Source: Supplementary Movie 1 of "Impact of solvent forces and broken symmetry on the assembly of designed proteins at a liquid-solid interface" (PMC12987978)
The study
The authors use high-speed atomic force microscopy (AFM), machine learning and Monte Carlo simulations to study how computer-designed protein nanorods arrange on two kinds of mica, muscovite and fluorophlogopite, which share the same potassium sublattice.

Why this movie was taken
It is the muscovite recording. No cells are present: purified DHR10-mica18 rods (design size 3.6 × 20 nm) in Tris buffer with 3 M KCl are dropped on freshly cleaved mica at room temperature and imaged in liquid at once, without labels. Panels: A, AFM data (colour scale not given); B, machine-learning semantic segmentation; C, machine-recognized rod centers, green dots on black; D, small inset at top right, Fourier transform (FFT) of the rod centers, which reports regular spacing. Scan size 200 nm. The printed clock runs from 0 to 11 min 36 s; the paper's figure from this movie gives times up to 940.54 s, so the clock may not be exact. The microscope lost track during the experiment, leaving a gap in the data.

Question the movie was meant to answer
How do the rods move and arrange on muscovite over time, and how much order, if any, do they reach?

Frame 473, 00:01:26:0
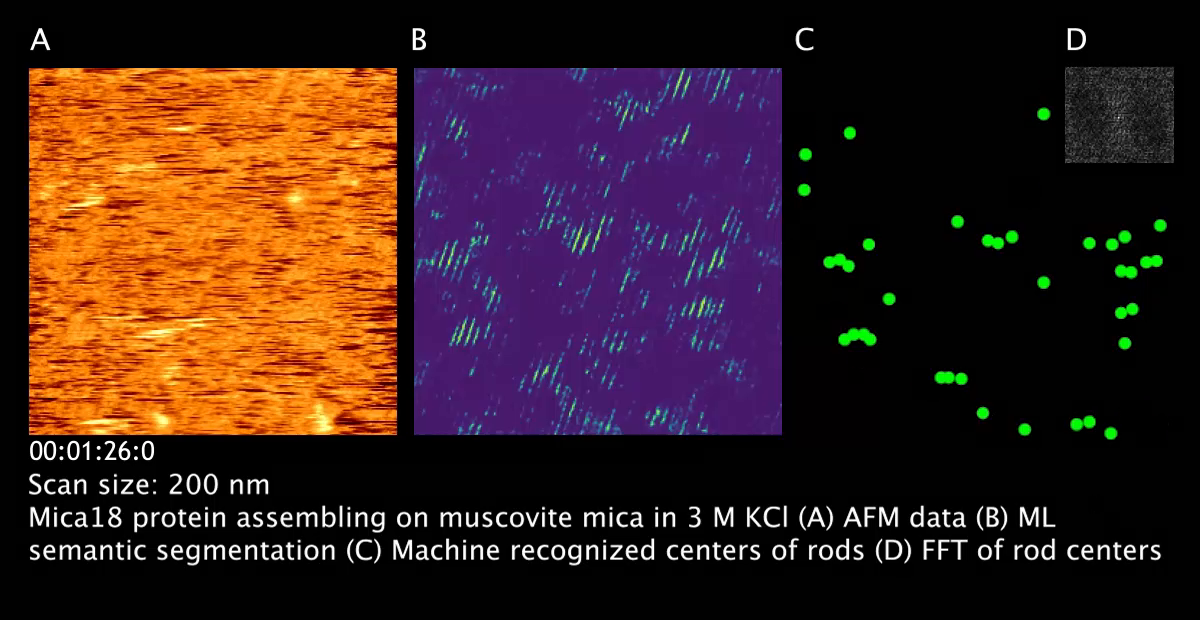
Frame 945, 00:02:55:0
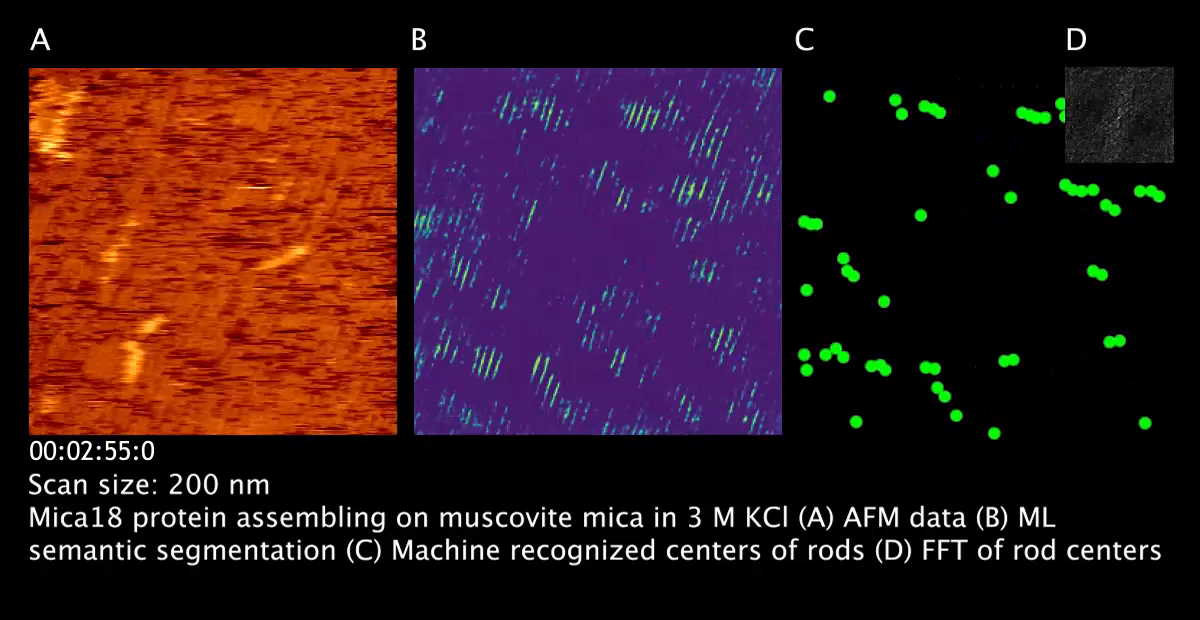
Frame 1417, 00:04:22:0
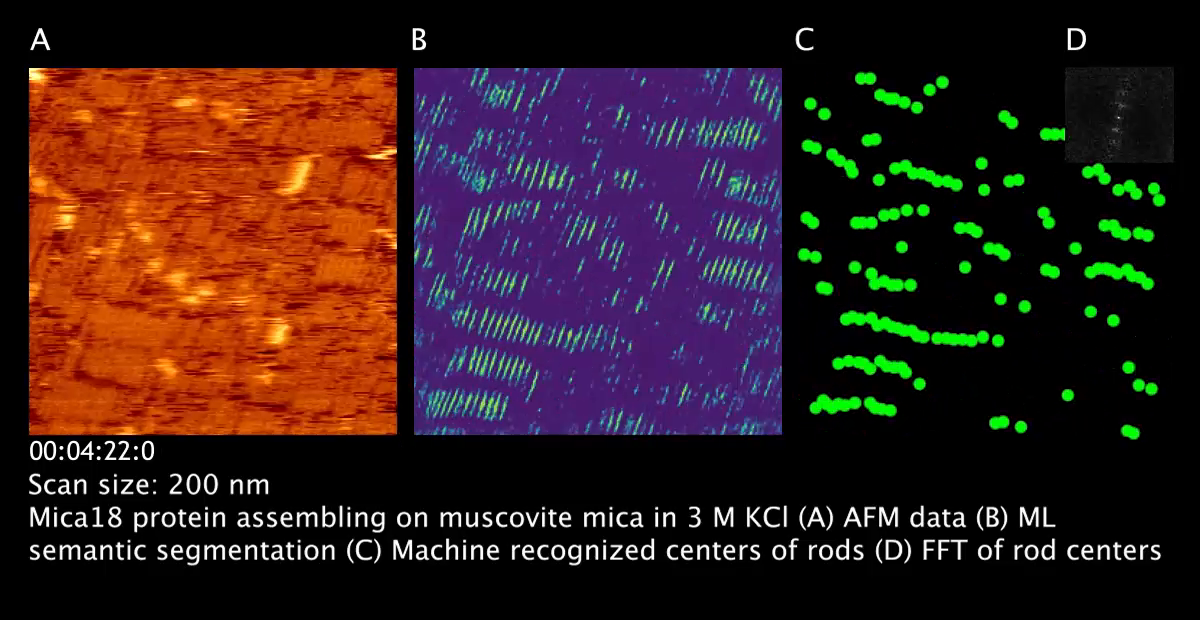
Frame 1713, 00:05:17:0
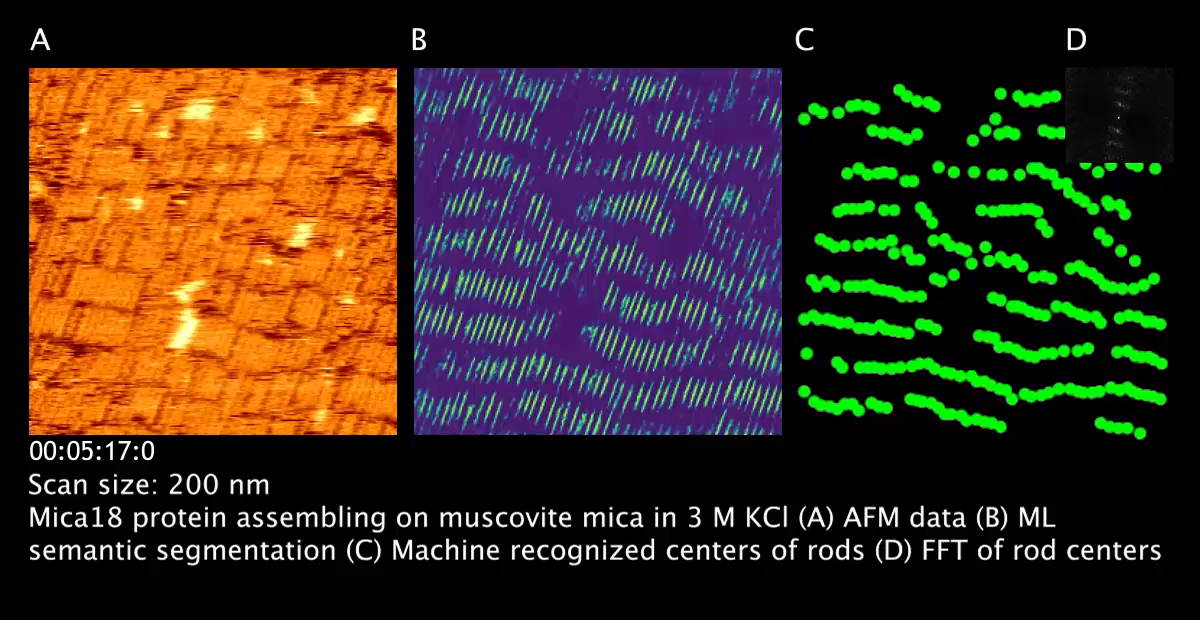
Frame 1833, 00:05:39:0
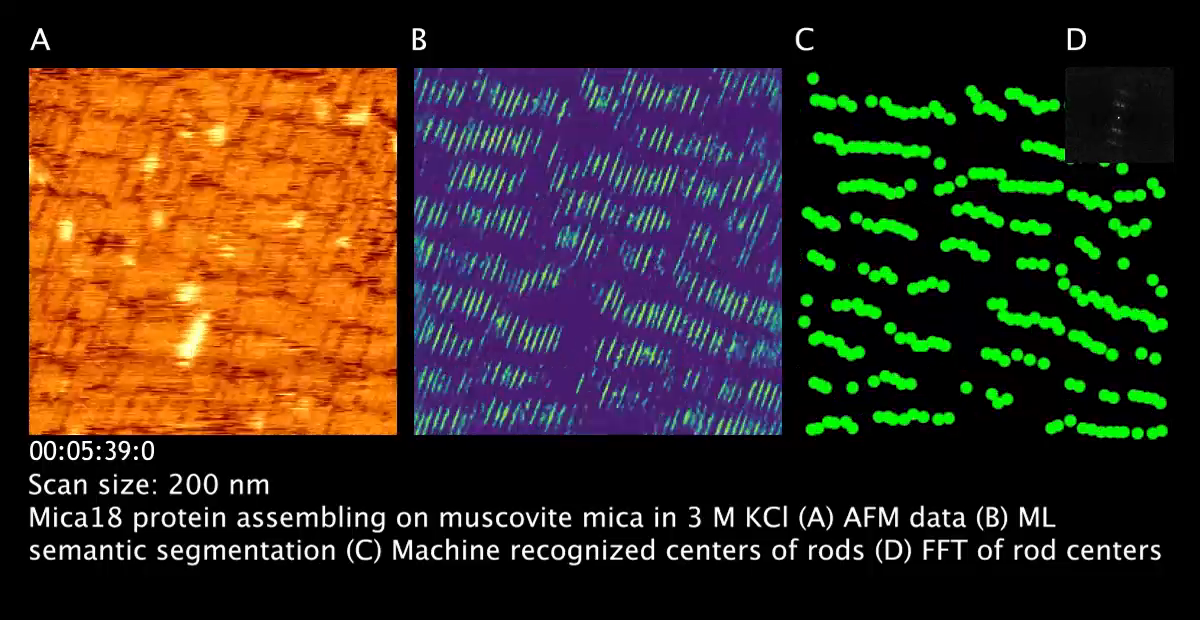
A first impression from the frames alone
Layering may be the slowing of an already crowded mobile film more than the filling of an empty surface. Seen: the AFM surface looks fully textured and faintly striped by about 1 min while few rods are recognized. Brighter scans at about 3:02-3:10 already hold over a hundred aligned rods without layers. Scan-to-scan matching appears only near 3:58-4:22, together with 21-22 nm rows. Inference: rods faster than the scan may already cover much of the mica as an aligned two-dimensional fluid that AFM blurs, so the rise in recognized centers would partly report slowing and not adsorption. Continued adsorption that raises density is the main alternative.

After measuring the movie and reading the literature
Rods may crowd mica before becoming visible
In one movie of protein rods on muscovite, rods recognized early barely stand out from the ground around them, which suggests that the ground already carries fast-moving rods and that the rising rod count partly reflects slowing; how much is new arrival was not measured.

First, what is missing: no bare-mica reference, no absolute height, no adsorbed mass, no second muscovite recording. Whether slowing outweighs adsorption therefore cannot be decided here.

The reader's observations hold. The printed clock counts scans (multiply by 1.351 for seconds). Aligned texture at rod spacing and angle is in the raw AFM in 22 of 23 scans at clock 30-60, when about five to ten rods are marked. At 3:02-3:10 about a hundred rods are recognized without rows. Structure that persists between scans appears near clock 240-270 and strengthens to the end.

The most informative test was contrast. Rods on bare mica should stand out. On fluorophlogopite they do: recognized patches exceed their ground by more than three ground standard deviations in 517 of 523 scans. On muscovite at clock 60-200 they exceed it by less than one in 108 of 108 scans, though by more than the shuffled-mask null. The ground is noisier than the patches in 104 of those 108. The contrast stays flat to clock 330, whereas filling of bare ground would shrink an initially large one. The simplest inference is ground already carrying moving rods. It does not extend to the first minute, where ground is noisier in only 8 of 28 scans.

The count is also not a faithful film measure: at clock 330-460 it falls by about a quarter while scan-to-scan persistence rises. Against my reading, line-to-line correlation does not rise then, and the count follows display brightness, so image quality may explain part of the fall.

Segmented rods move closer, about 4.8 to 4.3 nm, suggesting that density rises too; raw AFM did not confirm it. Adsorption and slowing are probably coupled. In the paper's simulations smectic order climbs only above packing fraction about 0.76, so a small gain in density could matter (inference).

The source paper already says the rods begin as a two-dimensional liquid with high mobility, yet it uses recognized rods as total coverage and explains their rise by faster attachment. Annexin-V on membranes is the nearest precedent: streaks when too fast to image, crowding-slowed diffusion, then crystals. What is new is narrow: evidence in one recording that this count is partly a visibility curve.

Verdict: observation confirmed; interpretation partly supported; substantial slowing 0.65, dominant slowing 0.4. Fixed-point height spectroscopy at clock 1-4 would settle it: a tip mostly at rod height supports the crowded fluid, mostly at mica height refutes it.

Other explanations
1. Adsorption drives the rise (the paper's percolation and attachment reading). For: count and persistence rise together at clock 240-330 (rho 0.71); segmented-rod spacing falls 4.82 to 4.28 nm between 140-180 and 360-420 (real-space 4.6 to 4.3 by 330). Against: the low, flat patch contrast at 60-330, where filling of bare ground should reduce an initially large contrast. The spacing fall is not reproduced in raw AFM. As sole cause 0.25; as partner of slowing about 0.75. Crowding by adsorption can itself cause slowing.
2. Early ground is mostly bare mica with scan noise. For: the coverage proxy (about 0.77) is what symmetric noise would also give; first-minute noise pattern (8 of 28). Against: contrast about 13 times smaller than f-mica in ground-SD units, ground noisier than patches in 104 of 108 scans at 60-200. For clock 60-200, 0.15; for the first minute, open.
3. Recognition follows image quality or display scale. For: dot area follows display brightness in four windows (rho 0.46-0.58). Against: scan-to-scan persistence grows by a scale-free measure. As main cause of the rise 0.1; of part of the dips likely.
4. Tip or feedback disturbance hides rods on m-mica. Not testable here; 0.1 as main cause.

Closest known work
Nearest opened: PMC6255864, HS-AFM height spectroscopy of annexin-V (passages). Same: streaks because molecules diffuse too fast to image, crowding lengthens dwell times, then a 2D crystal. Differs: lipid support, real surface-density measurement. PMC12987978 (source, opened): states the early 2D liquid but treats recognized rods as coverage. Pyles et al. 2019 Nature (only a page reproduced in the source SI): short rods of the same family probably form a 2D liquid too fast for conventional AFM. PMC12058615, DNA origami on mica (passages): visible coverage rises to a monolayer, then order anneals. PMC4560778, DNA origami on bilayer (passages): mobile units form lattices. Left as new: evidence, in one recording, that the published rod count is partly a visibility measure (low patch contrast; count and persistence moving oppositely).

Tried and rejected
Skew sign flip as a coverage clock: colour-map artefact in dark scans, absent on single channels. Coverage proxy from the 2nd percentile: noise on bare mica gives the same value. Absolute height: minimum and maximum are nearly constant per scan, implying per-scan scaling. Raw-AFM spacing over time: unstable, 4.8-5.9 nm, no usable real-space peak; its ratio-peak estimate moved 5.1 to 4.4 nm but the excess centroid moved only about 5.0 to 4.9, so compaction rests mainly on the machine-learning panel. Late real-space peaks near 3.6 nm are unreliable. My earlier wording that crowding holds within the first minute, and that line correlation rises independently throughout, is withdrawn.

